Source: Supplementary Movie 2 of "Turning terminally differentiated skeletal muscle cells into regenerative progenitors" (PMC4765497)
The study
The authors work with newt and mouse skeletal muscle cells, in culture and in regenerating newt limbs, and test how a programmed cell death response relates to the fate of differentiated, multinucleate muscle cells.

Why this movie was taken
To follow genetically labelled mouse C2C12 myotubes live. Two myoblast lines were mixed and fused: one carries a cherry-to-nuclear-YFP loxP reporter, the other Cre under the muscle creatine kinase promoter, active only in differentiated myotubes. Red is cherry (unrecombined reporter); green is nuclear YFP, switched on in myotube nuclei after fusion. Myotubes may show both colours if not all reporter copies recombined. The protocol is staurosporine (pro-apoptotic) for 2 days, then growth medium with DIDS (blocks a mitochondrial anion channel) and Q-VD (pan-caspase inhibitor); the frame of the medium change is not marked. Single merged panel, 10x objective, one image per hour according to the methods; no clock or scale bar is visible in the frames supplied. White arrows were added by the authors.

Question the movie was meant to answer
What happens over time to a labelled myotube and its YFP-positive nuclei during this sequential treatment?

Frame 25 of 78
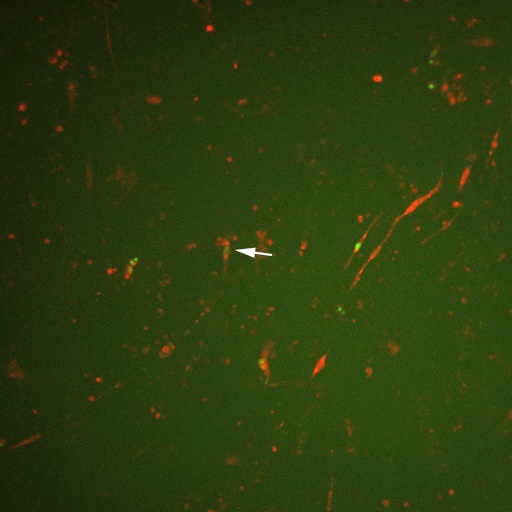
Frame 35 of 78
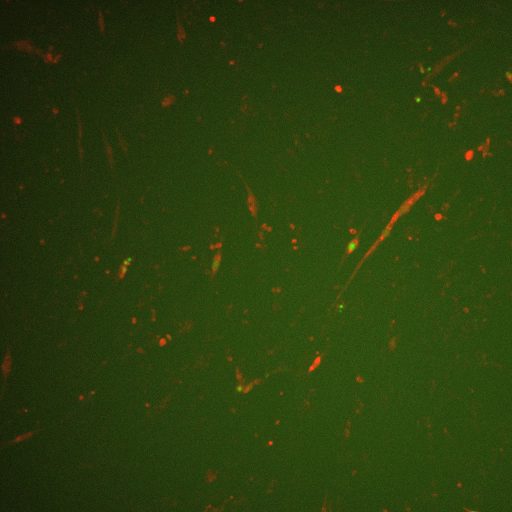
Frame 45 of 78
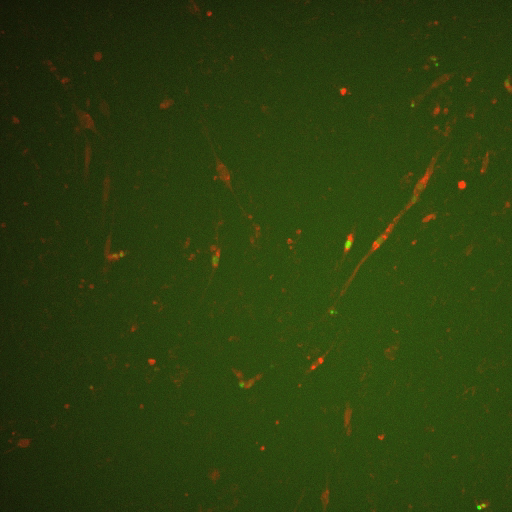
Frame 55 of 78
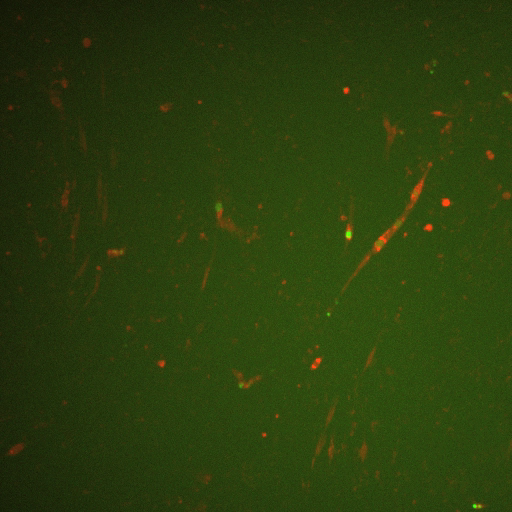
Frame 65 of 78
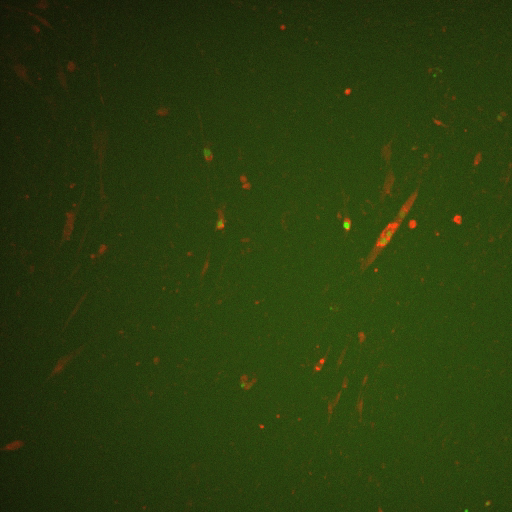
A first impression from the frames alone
A migrating cherry-only cell appears to pick up and carry a YFP-positive dead-muscle fragment. A small bright YFP speck left from myotube death moves only slightly between frames 25 and 42. From about frame 45 a cherry-only cell reaches it. The speck then travels down with that cell through frames 47, 49, 51 and 53, while the nearby YFP spindle hardly shifts, so stage drift does not explain it. It then seems to stay near the cell or trail behind it. Known biology: myoblasts and other non-professional phagocytes can engulf or bind apoptotic bodies. Inference: surviving reporter myoblasts may clear muscle debris. If so, YFP can also arrive in a cell by uptake rather than ancestry, which matters for a lineage label. Engulfment is not resolved; sticking to the surface would look the same.

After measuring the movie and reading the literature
A muscle cell seems to drag dead debris
In one case, a surviving mouse muscle precursor cell meets a glowing scrap of dead muscle, the scrap travels with it for some seven hours and is then left behind, which fits debris stuck to the outside of the cell better than debris that was eaten.

This rests on one event, 1 of 3 contacts between a cell and debris that I looked at, in one movie. The decisive tests (depth, acid dye, blocking of binding) cannot be run here.

After staurosporine kills most of the culture, YFP-positive scraps lie among surviving cherry-only cells. One scrap appears at frame 25, at an abrupt background change that is probably the medium change, so its parent myotube is unknown. For 17 h it creeps about 22 px. At frames 43-44 the leading process of a cherry-only cell reaches it. From 46 to 52 the scrap moves 33 px and the cell 41 px in much the same direction. A neighbouring YFP speck moves 2 px, and the field hardly drifts. The first reader's observation is therefore there.

How strong is the link? My first test said no other debris moved so far. That test was biased, since its step limit would have lost the scrap itself. Redone so that it recovers the scrap, 7 of 82 tracks reach 30 px in 6 h; some are living nuclei, but others are loose bodies with no visible cell. Distance alone proves nothing. The case stands on the timing at contact, the shared path and the still neighbour. Hourly steps do not match.

The end was not followed by the first reader. The scrap passes from the cell's leading side to its rear. At frame 54 the cell is round and by 59 there are two, so it probably divided; the scrap is left outside while the cells move on. No clear YFP spot remains in the cell at frames 55-58. I infer attachment to the outside. Brief uptake is possible, because the scrap overlaps the body at 47-50.

YFP falls about five-fold from frame 42 to 57 while cherry holds, as in an acid phagosome. But the fall begins some 8 h before contact and continues after release. It is steepest during contact, which keeps engulfment alive.

The warning about the lineage label is fair in principle but unproven: here the cell kept no clear YFP, and the paper scores YFP-positive mononucleate cells with EdU. This gives no ground to doubt its count.

The figures of this experiment and the passages read do not mention debris carriage. C2C12 cells are already known to engulf dead cells. What remains is one ordinary example of debris handling.

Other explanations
1) Engulfment, then expulsion: about 13%. For: C2C12 cells engulf dead cells; YFP falls and cherry holds, as for an acid phagosome. Against: fading starts at 35-36, about 8 h before visible contact, and goes on after release; the speck ends outside.
2) Passive pushing or snagging with no specific binding: about 10%. For: another remnant is turned but not carried. Against: about 7 h in contact with one cell. The movie hardly separates this from attachment.
3) Loose debris drifting by itself while a cell passes: about 8%. For: a YFP/cherry body and red bodies move 30 px or more in 6 h with no visible cell. Against: onset at contact, shared path, still neighbour.
4) The cell's own YFP fragment, or stage drift: about 1%. Against: the speck is there 18 h before the cell, and the field is still.

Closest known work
Nearest: PMC10684882 (opened): C2C12 myoblasts engulf dead thymocytes, better before differentiation, and it cites earlier work on uptake of apoptotic C2C12. Same cell line and kind of target; differs in bulk uptake assays. What is left as new is only one followed example of a fragment moved and left behind.
PMC12897927 (opened): uptake of apoptotic myoblasts in C2C12 cultures, fixed images.
PMC5299216 (opened): beads on the fibroblast edge move rearward with actin; much faster, about 46 nm/s.
PMC11024195 (opened): green falls and mCherry stays in acid phagosomes.
PMC5712531 (abstract only): fibroblasts and other non-professional phagocytes engulf apoptotic cells.

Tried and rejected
Claim that no other debris moves as far: withdrawn (a check against). Phase correlation for drift may lock on fixed background; object tracking used. First cell segmentation took the wrong object, redone from seeds. Checks returned no output. YFP fading as proof of acidification: rejected, it starts before contact. Bleaching alone: a neighbouring speck loses only about a fifth. Second clear carriage: not found in the contacts viewed. Residual-green test at frame 59: discarded. Literature searches for release at mitosis and non-engulfing transport gave no match in the titles and openings returned.

